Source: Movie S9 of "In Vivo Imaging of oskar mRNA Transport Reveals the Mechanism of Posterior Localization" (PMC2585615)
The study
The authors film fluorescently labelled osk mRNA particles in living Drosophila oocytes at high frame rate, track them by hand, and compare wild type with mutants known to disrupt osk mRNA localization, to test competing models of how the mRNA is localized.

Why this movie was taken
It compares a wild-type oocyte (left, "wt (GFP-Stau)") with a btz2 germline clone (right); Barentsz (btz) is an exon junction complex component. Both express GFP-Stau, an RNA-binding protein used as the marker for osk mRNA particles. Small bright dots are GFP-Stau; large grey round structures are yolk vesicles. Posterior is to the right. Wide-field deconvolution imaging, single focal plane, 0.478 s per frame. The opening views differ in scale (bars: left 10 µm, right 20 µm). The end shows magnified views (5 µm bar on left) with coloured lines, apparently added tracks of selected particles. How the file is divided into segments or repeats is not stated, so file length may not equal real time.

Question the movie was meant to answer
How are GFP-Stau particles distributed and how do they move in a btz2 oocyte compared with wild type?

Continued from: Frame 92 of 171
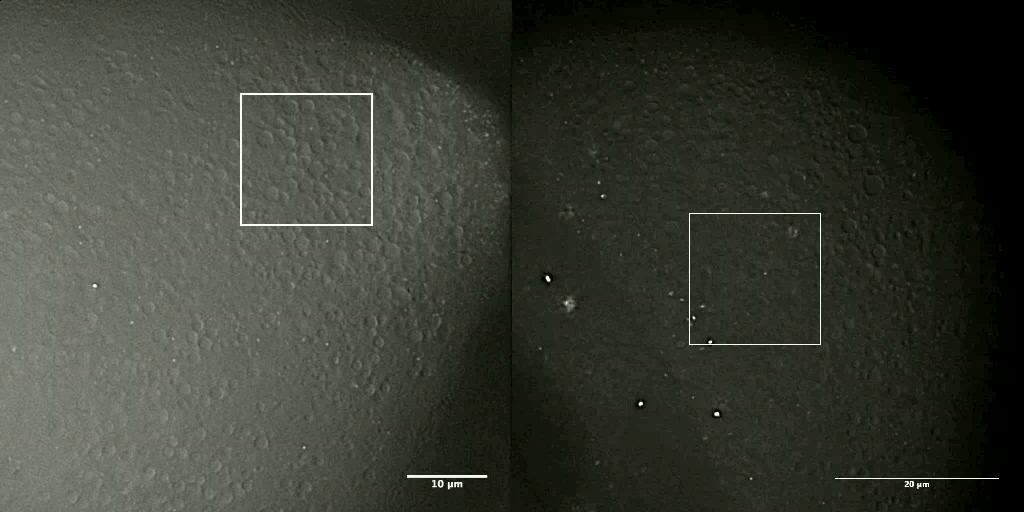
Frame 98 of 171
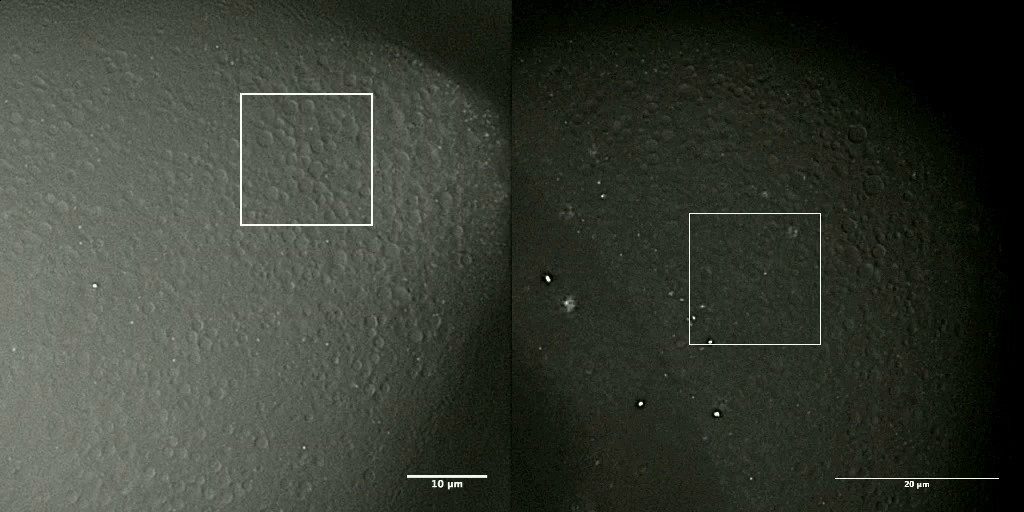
Neither oocyte visibly changes over this nominal 2.9 s, and the stillness probably belongs to a held image rather than to the cells. In btz2, the anterior Staufen cluster, the dot inside the box, the large yolk vesicles and even the paired clumps in presumed nurse cell cytoplasm keep the same positions and shapes. Earlier, one clump near the yolk edge moved about 0.9 µm in a similar time, and the paired clumps repeatedly changed shape or brightness. In wild type, the brightest GFP-Stau dot, its faint neighbours and the posterior cortical particles are equally fixed, and only slight image texture varies.

Living cytoplasm would normally show at least some jitter or focal drift among so many particles. This interval therefore should not be counted as evidence that osk particles are paused in either genotype, or that losing Barentsz immobilises them. The distribution difference stands: a posterior population in wild type, none evident in btz2.

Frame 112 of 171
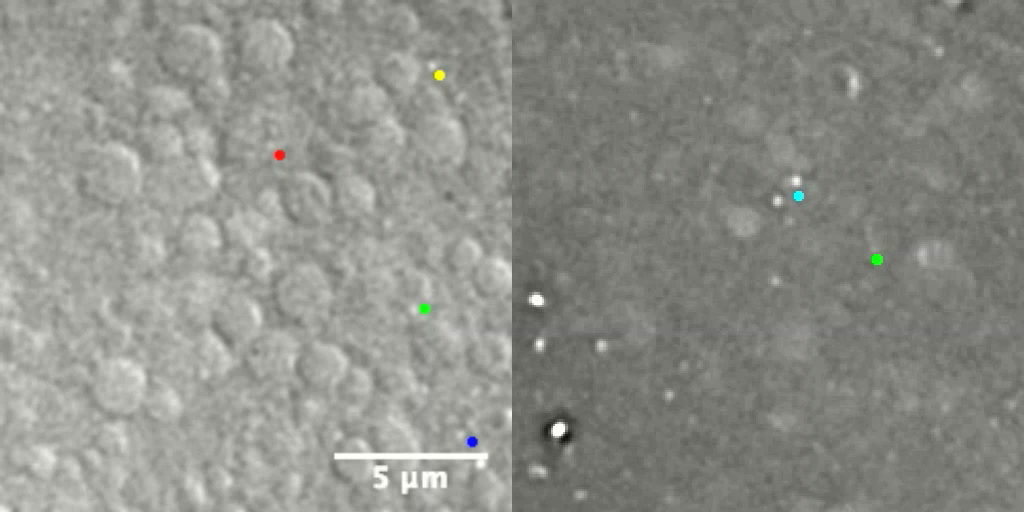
Neither oocyte shows any particle movement over this interval: the image stays held, as noted before, and then gives way to magnified views of the boxed cytoplasm, taken from the opening image of each sequence. In wild type, the four particles picked for tracking lie short of the posterior cap, in cytoplasm packed with yolk vesicles up to about 2 µm across. Any motor run there must thread the narrow spaces between them, which probably helps confine particles that are not being carried.

In btz2, the two picked particles lie roughly 8-11 µm posterior to the nearest bright anterior clump, supporting the earlier point that Staufen particles reach the mutant's interior without Barentsz. The mutant's clumps do not match their positions in the box just shown, and its yolk discs look filled again, because the view has gone back from the bleached end of the recording to its start. Whatever follows may therefore re-show movements already seen at lower magnification.

The markers probably show where tracks begin, so speed and direction remain unknown. Four tracks against two, chosen by hand, say nothing about how often particles move.

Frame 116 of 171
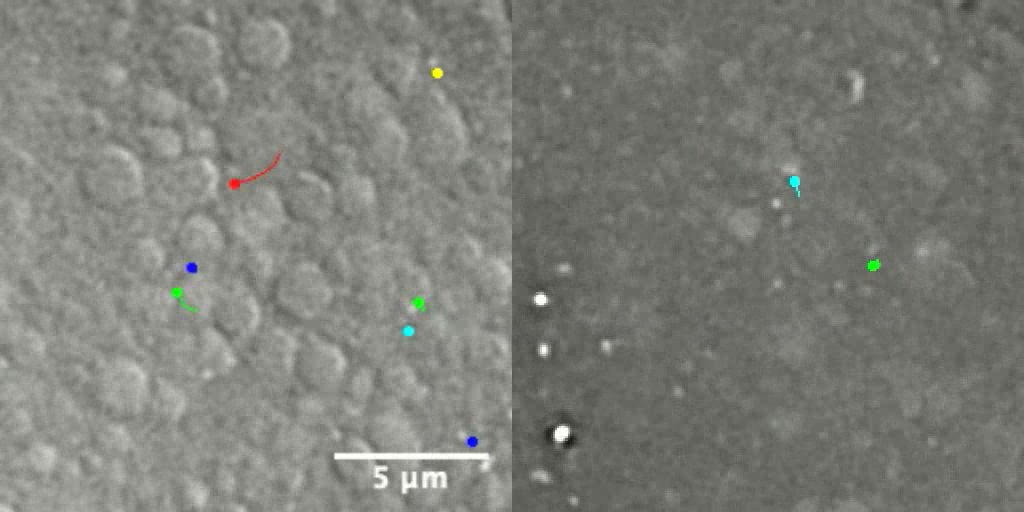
In wild type, osk particles now show the fast, directed movement expected of motor transport. One follows a smooth, curved path of about 1.8 µm between yolk vesicles at a nominal 0.9 µm/s without visibly pausing, while the vesicles barely move, which argues against bulk flow. A second covers about 0.9 µm at similar speed, bending around what looks like a yolk vesicle. Both go anteriorly and sideways, away from the pole; this fits a weakly biased microtubule network but cannot measure bias. Other tracked particles move 0.3 µm or less, so runs and pauses coexist. Because the view re-shows the first seconds of the recording, these faint particles were running while the brighter ones elsewhere in the same oocyte stayed parked.

In btz2, one tracked particle barely moves beyond the shared drift. The other stays still, then jumps about 0.5 µm sideways, against that drift. The markers in this panel sit slightly off their particles; the bright dot beside this one shifts with it by about 0.4 µm, so the jump is probably real, but one step does not establish a run. The mutant view also refreshes only every second frame, making speeds uncertain.

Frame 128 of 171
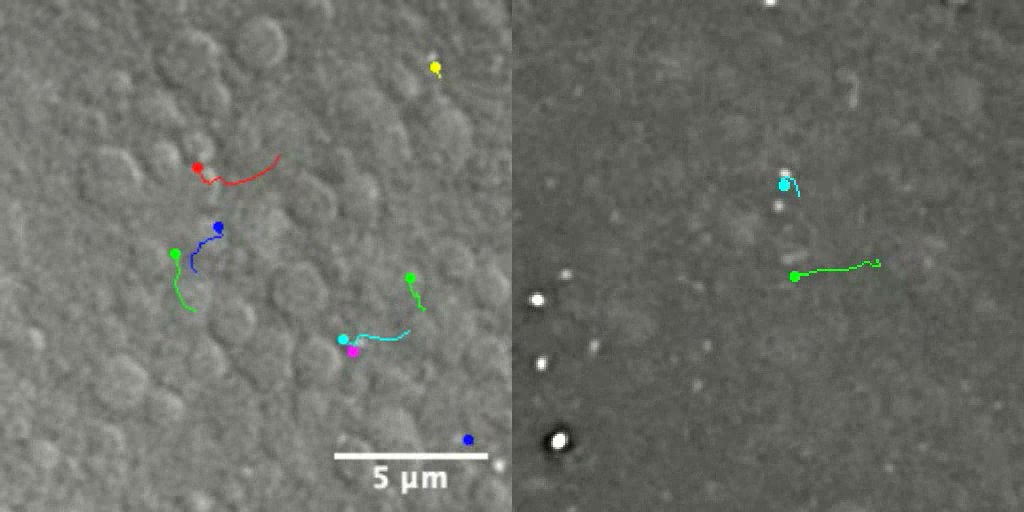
The btz2 oocyte confirms that osk particles can make sustained, directed movements without functional Barentsz. After lingering near its start, one Staufen particle speeds up and covers about 2.5 µm in a nearly straight line, while surrounding clumps drift only about 0.1 µm, so bulk flow is unlikely. A motor probably engaged it, nominally at 0.5-0.9 µm/s by the end, although the mutant's uneven refresh makes speed uncertain. It is heading toward the place where a run was seen at lower magnification, so it is the approach to that run rather than a second example. It heads anteriorly, but one run cannot establish bias. The other tracked mutant particle only jitters, so its earlier jump was not the start of a run.

In wild type, transport is intermittent and varied in direction. One particle runs about 1.6 µm anteriorly, then stalls beside another particle; the earlier long-distance runner also stalls. A third bends past a yolk vesicle, gaining about 0.9 µm posteriorly. Motility thus survives in btz2; whether runs are rarer or less posteriorly biased remains open.

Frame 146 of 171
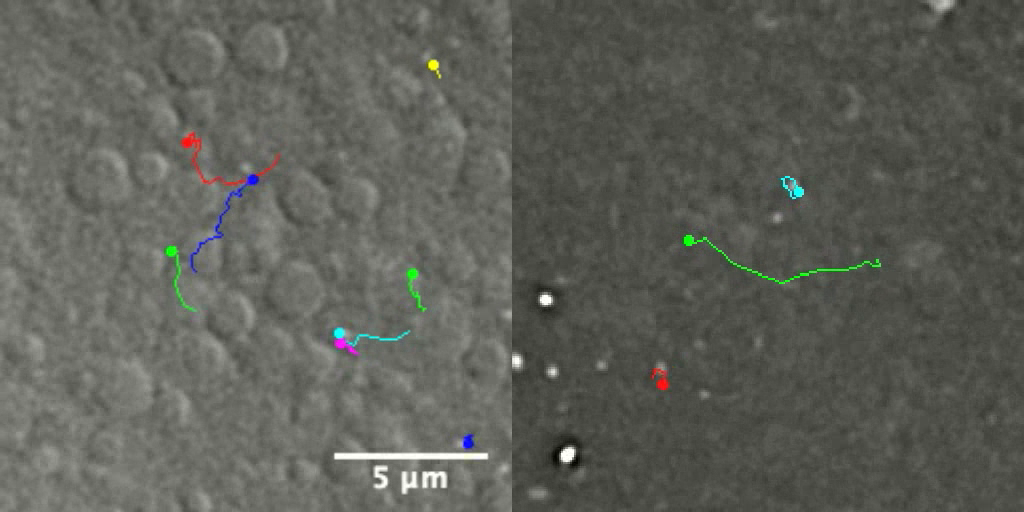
The mutant's travelling osk particle extends its run by about 3.6 µm and is clearly under motor control, so without Barentsz particles can still engage a motor for micrometres. It slows, turns by roughly 50°, then runs at a nominal 1 µm/s, possibly after switching microtubules. Its Staufen signal is round at the turn and smeared into an arc during the fast phase, the same sharp dot and streak already seen at lower magnification; this is that event in detail, not a second run. It moves anteriorly while neighbouring clumps drift slightly posteriorly, ruling out bulk flow. The signal then fades as the track halts, so this may be focus loss rather than a true pause. Another tracked mutant particle and a newly marked one only wander or drift.

In wild type, one particle moves about 1.9 µm posteriorly and sideways, slowly (about 0.2 µm/s) and jaggedly but persistently while yolk vesicles barely shift. This suggests short pulls with frequent interruptions, though confined diffusion may contribute. Another gains about 0.8 µm, mostly early, and most others stay parked. These opposite headings cannot establish a bias in either genotype.

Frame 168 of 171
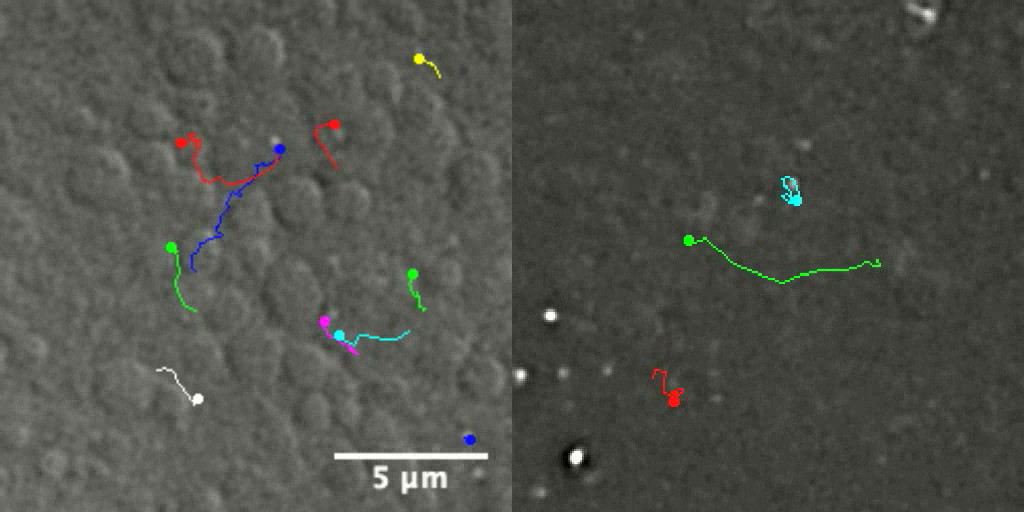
In wild type, osk particles keep alternating short pulls with pauses, now in several directions within a few micrometres. The slow, jagged particle advances another 1.3 µm posteriorly and sideways in two bursts separated by near-stillness, which favours interrupted motor pulling over confined diffusion. Its latest stretch nearly retraces, in reverse, the path along which another particle ran anteriorly, so oppositely oriented microtubules probably share this channel, although opposing motors could also explain it. A newly tracked particle runs about 1.7 µm, mainly posteriorly, then stalls. Another goes about 1.3 µm anteriorly and sideways, then turns by roughly 100° and heads posteriorly, perhaps after switching microtubules. Most others creep or stay parked.

In btz2, no new directed run appears. One tracked particle circles within about half a micrometre; the other shifts about 0.6 µm, much of which its drifting neighbours share. The earlier runner's halted marker no longer tracks a clear dot. Mutant particles can therefore move, but these few hand-picked tracks cannot show whether runs are rarer or less posteriorly biased.

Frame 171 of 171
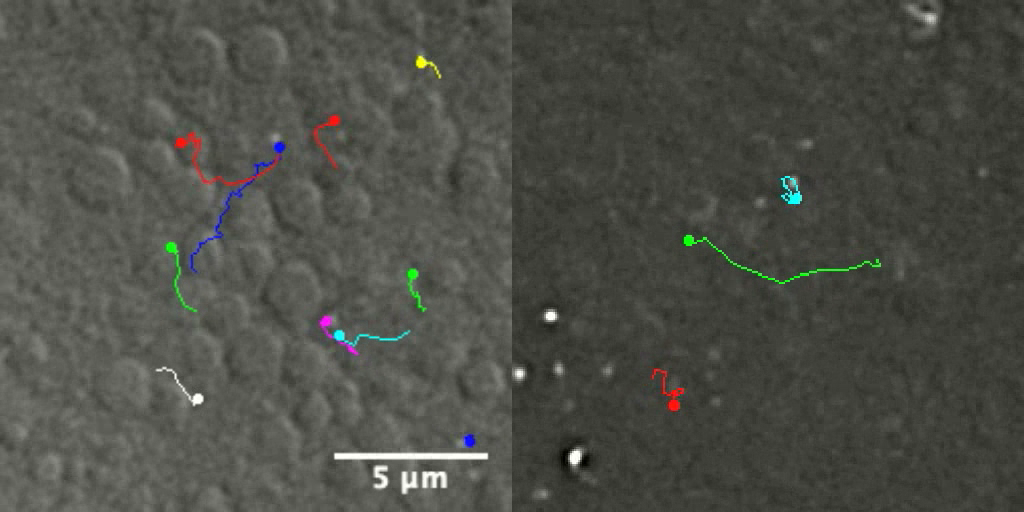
No tracked osk particle starts a new run over this nominal 1.4 s, in either genotype. In wild type, the long-travelling jagged particle and the one that reversed course stay near where they had arrived, and the other tracked dots shift by only about 0.1 µm, close to frame-to-frame jitter. In btz2, the circling particle stays confined and the other creeps barely further. Most particles thus pause together, as expected if motor runs are brief and rare, though this interval is too short to measure how rare.

Overall, the movie separates motility from localization: without Barentsz a particle can still run for micrometres, yet no posterior cap is seen. Tracking of many particles in the broader study found that the weak posterior bias of wild type is reversed in btz mutants. The mutant's single long anterior run fits that result but cannot establish it. Repeated slightly biased runs, probably combined with anchoring, would build the wild-type cap.

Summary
The oocyte moves osk mRNA, marked by GFP-Stau, in brief motor runs separated by long pauses, and keeps what reaches the posterior. Other work shows that kinesin-1 drives most of these runs along weakly polarized microtubules; without it most particles stop, though a few still move (PMC3823658).

In whole-oocyte views (nominal 0-43 s), wild type holds a posterior cortical population while its brighter particles stay mostly parked. The btz2 oocyte keeps Staufen clumps near its anterior, with dimmer particles scattered through the yolk, and shows no posterior cap; one of its particles streaks about 2.6 µm anteriorly (frames 19-25). Abrupt jumps at about 29 s and 43 s are restarts of the sequence, not cell behaviour: wild-type frames 61-91 repeat frames 1-31, and mutant frame 91 repeats frame 1.

Magnified views (53-81 s) replay the first 60 frames inside the boxes and reveal fainter moving particles. Wild-type particles run about 1-2 µm at up to 0.9 µm/s, pause, turn and head in several directions; one advances jaggedly. The same btz2 particle travels over 5 µm anteriorly in all, turning once, while others wander or drift. Repeated, slightly biased runs plus anchoring would probably build the wild-type cap. Times are nominal, and the mutant image refreshes only about every second frame.

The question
Partly answered. Distribution is clear in this pair of oocytes: wild type has a posterior Staufen population (frames 1, 50), whereas btz2 has anterior clumps, dispersed dim particles and no cap (frames 1, 50, 90; dim particles best in 1 and 91, which are the same image).

Movement is answered only qualitatively. Directed runs occur in wild type (frames 112-168) and in btz2 (frames 19-25, the same event magnified in 116-146), so losing Barentsz does not abolish motility. The only long mutant run goes anteriorly, matching the reversed bias reported by the wider study. A few hand-picked tracks, one oocyte per genotype, replayed frames and uneven mutant refresh cannot show whether frequency, speed or directional bias differs.

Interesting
1. Two wild-type particles use nearly the same path between yolk vesicles in opposite directions (frames 112-168). Oppositely oriented microtubules may share a channel, or one particle may have opposing motors. The overlap is clear to within about 0.4 µm; the cause is uncertain. Image GFP-Stau with a plus-end marker such as EB1, and repeat with kinesin reduced.

2. The mutant's runner turns by about 50° and continues, and a wild-type particle turns by about 100° (frames 128-168). They may switch microtubules, follow bent ones, or be deflected by yolk. The turns are convincing; switching is a guess. Image labelled microtubules and particles together at high speed, in three dimensions.

3. Large, bright clumps in presumed nurse cell cytoplasm beside the btz2 oocyte drift, fade and return (frames 1-90); the largest moves about 5.5 µm along the oocyte's anterior margin while the anterior cluster inside shifts little more than 1 µm. They could be Staufen assemblies held up before entry, aggregates or debris; I have low confidence in any reading. Test with osk in situ hybridization, an unlabelled control, z-stacks and matched wild-type views of the same region.

